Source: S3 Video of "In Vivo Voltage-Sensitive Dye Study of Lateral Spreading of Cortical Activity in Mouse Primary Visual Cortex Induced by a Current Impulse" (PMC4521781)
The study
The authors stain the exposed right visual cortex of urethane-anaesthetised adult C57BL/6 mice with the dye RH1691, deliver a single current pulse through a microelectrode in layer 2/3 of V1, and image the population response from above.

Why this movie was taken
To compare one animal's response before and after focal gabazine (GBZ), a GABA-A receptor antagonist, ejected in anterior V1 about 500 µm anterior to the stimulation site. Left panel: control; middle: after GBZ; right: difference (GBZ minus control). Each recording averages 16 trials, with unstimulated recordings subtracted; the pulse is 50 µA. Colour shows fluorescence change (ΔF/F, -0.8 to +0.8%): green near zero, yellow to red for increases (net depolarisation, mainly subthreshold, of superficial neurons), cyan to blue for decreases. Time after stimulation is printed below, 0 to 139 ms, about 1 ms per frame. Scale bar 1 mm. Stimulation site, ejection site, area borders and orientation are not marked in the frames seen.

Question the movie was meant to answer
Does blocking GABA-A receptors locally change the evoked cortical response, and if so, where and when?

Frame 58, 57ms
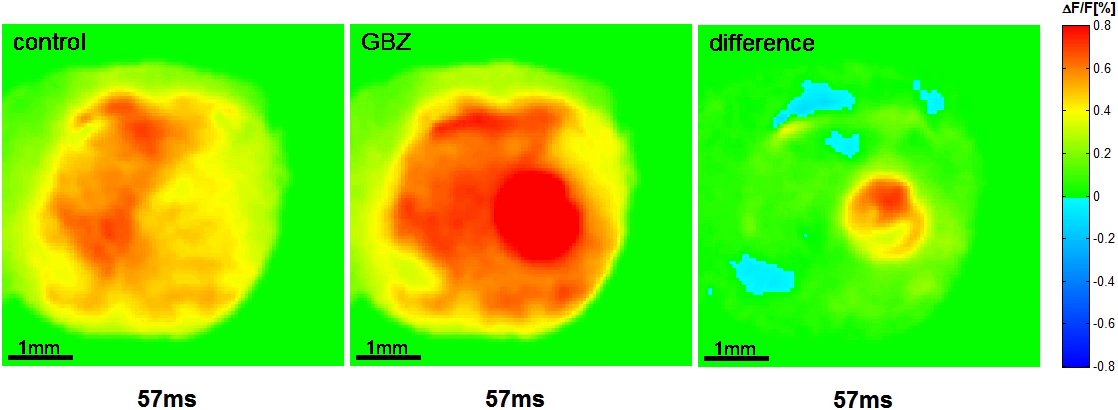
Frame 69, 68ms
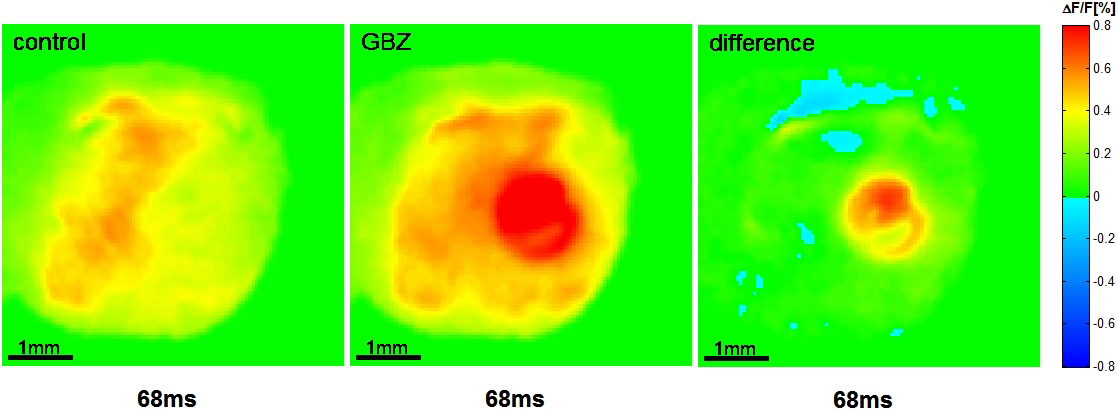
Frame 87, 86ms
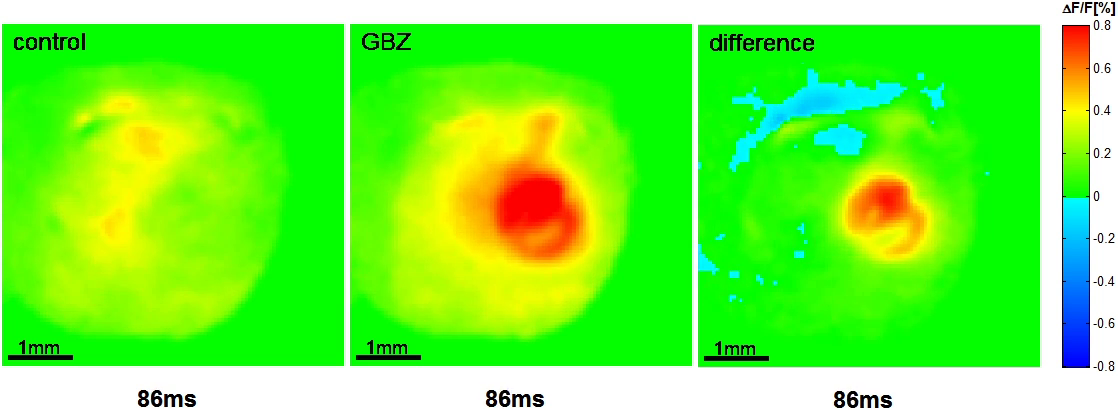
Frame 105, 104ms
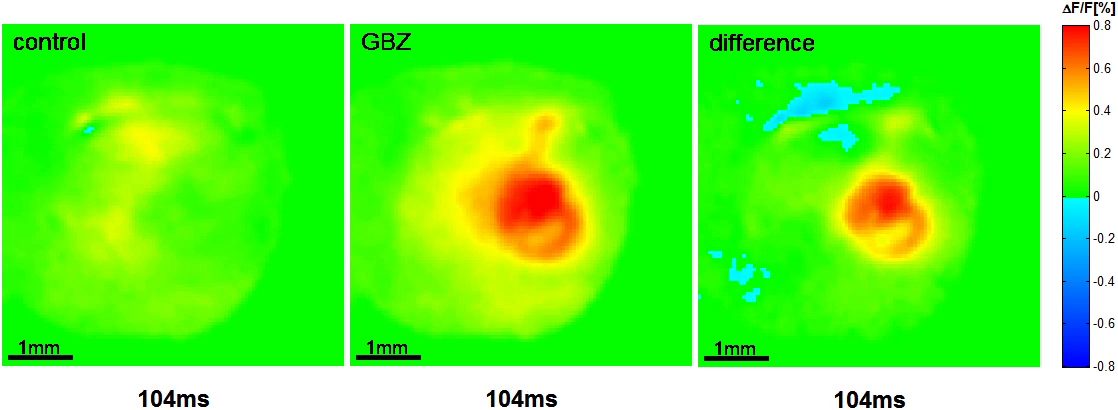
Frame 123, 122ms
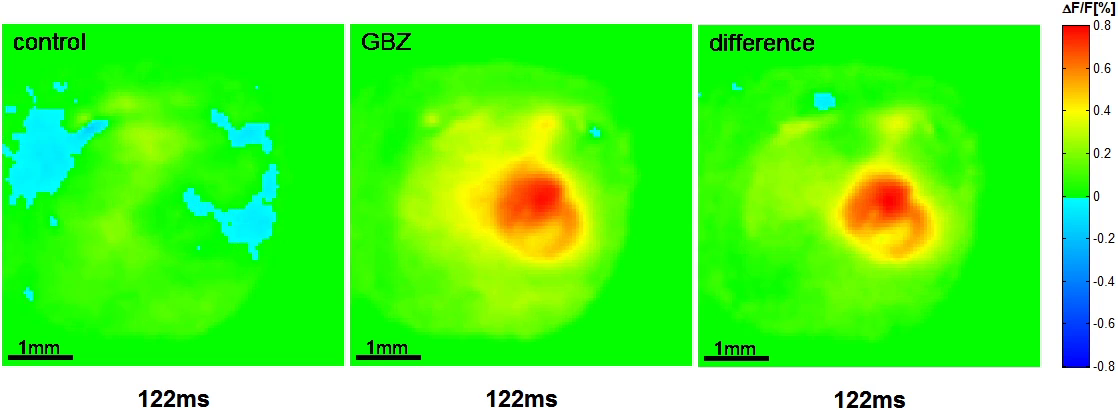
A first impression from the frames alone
The gabazine-dependent component behaves like an added step that hardly decays. Seen: from 57 to 139 ms the peak difference stays at about 0.7-0.8% and even creeps up, while control falls from about 0.4% to slightly below zero and the gabazine core falls by a similar absolute amount. Simple multiplicative amplification would make the gain shrink along with the control response. Inference: the evoked wave may ride on a nearly independent plateau, such as a self-sustaining recurrent or NMDA-supported state triggered by the pulse. Late negative drift in control inflates it somewhat, and clipping until about 113 ms means the core's absolute level before then is reconstructed from control plus difference.

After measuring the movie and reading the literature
Gabazine's extra signal lasts, but later falls
In one mouse, blocking local inhibition leaves the cortex depolarised by a near-constant extra amount from about 60 to 140 ms, but the paper's own longer trace shows that extra amount then falling, so it is not a lasting added step.

In this one mouse a pulse to V1 normally evokes a depolarisation that inhibition cuts short. With gabazine around a pipette in anterior V1, the response there is larger and outlasts it. The first reader noted that the extra part hardly changes from 57 to 139 ms. That is correct in the single gabazine movie: 0.70 to 0.78% in the core while control falls from 0.42 to -0.08%. The gabazine panel is clipped until about 115 ms, but control plus difference matches it within 0.003% once unclipped, and tissue just outside the core, clear of the difference ceiling, behaves alike. A pure gain fails (rmse 0.56%).

The upward creep is not local: tissue more than 1.4 mm away rises at nearly the same rate. Removing it leaves the core flat at 0.65-0.72%.

Is it an independent plateau? The movie cannot decide. On raw traces, one exponential of 178 ms for gabazine ties with control plus an offset at slightly reduced gain (0.0088 v 0.0101%), and both beat a pure offset (0.027%). After far-field correction the pure offset predicts held-out frames better than the exponential, in three of three regions. That goes against my reading.

The paper goes further in time. Fig 8C, same animal, runs to about 230 ms: the difference peaks near 0.8%, is about 0.69% at 190 ms and 0.53-0.55% after 210 ms. Gabazine at 220 ms reads about 0.43%; a fixed step predicts 0.64%, the raw exponential 0.44%. So a lasting step is excluded and a slow decay favoured, on one animal and one curve read by eye from a nearby box. About half of that late fall is a fast drop at 190-208 ms, which a single exponential does not describe. It could be the blurred end of a sustained state, or noise. Sixteen-trial averages at one current cannot tell.

No other movie of the paper holds gabazine (0 of 2). In S1 the 50 minus 25 uA difference decays in both regions measured, so a flat difference is not automatic when responses differ in size.

Seen: a large, local, long-lasting extra depolarisation that later falls. Inferred: loss of GABA-A truncation, the authors' own explanation, with falling-phase half time up 68 +/- 30 ms in six mice. Untested: NMDA or recurrent support and all-or-none behaviour. NMDA receptors do sustain late L2/3 responses in rat barrel cortex (PMC6567857), which makes that plausible only. The observation is sound but already plotted; the step reading is not supported.

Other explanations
1. Nearly independent, self-sustaining plateau that lasts about 190 ms then ends (about 15%). For: offset fit in the window, better than exponential after far-field correction (3 of 3 regions); fast drop near 200 ms in Fig 8C. Against: the difference already falls from about 0.79 to 0.69% between 145 and 190 ms; the gabazine trace declines throughout; graded falloff in space. The trial average hides whether single trials are all-or-none, so gradual onset is only weak evidence against.

2. Permanent added step: excluded within the one animal by Fig 8C. Under 1%.

3. Pure multiplicative gain: rmse 0.56%, control crosses zero while gabazine is +0.7%. Under 1%.

4. Drift or baseline subtraction as sole cause (about 4%): explains the whole creep (+0.093 of +0.10% per 100 ms) but only 0.11% of the 0.78% at 139 ms. Blank trials alternated. A very local slow artefact at the pipette cannot be excluded from the movie, though the effect was reported as reversible.

5. Clipping (about 1%): annulus pixels never near the difference ceiling show the same non-decay.

6. NMDA-supported slow decay: a refinement of the favoured reading, untested here.

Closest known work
Nearest: PMC4521781 (opened; the source), which plots the same difference curve for longer and unclipped. Left as new: only the explicit gain-versus-offset comparison and far-field correction, which are analysis, not a new phenomenon.
PMC6567857 (opened passages): NMDA block in rat barrel cortex removes the late evoked L2/3 response; it cites disinhibition-induced polysynaptic responses in L2/3 (Laaris 2000) and CA1 (Crepel 1997), neither opened. Same: late slow excitation. Differs: sensory input, no gabazine.
PMC3283628 (opened passages): bath and focal bicuculline produce epileptiform events in cingulate slices; fewer afterdischarges with MK-801. Differs: slice, spontaneous events.
PMC3539829 (opened passages): receptor components by subtraction of VSD traces in V1 slices. Differs: GABA-A component isolated after glutamate block.
PMC4751260 (opened; keyword search found no GABA match): same stimulation approach.
PMC10341462, PMC4166350: search openings only, not opened.

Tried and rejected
Rejected: pure gain; clipping as cause; drift as sole cause; permanent step (Fig 8C); flat difference as a general result of comparing unequal responses (S1, 2 of 2 regions decay). My first draft said only a few difference pixels approached the ceiling and that the exponential was clearly best: corrected, since 57% of core pixels exceed 0.78% at 139 ms and affine ties with exponential. Not decided: offset versus slow decay inside the movie window. S2 has no gabazine and is thresholded.

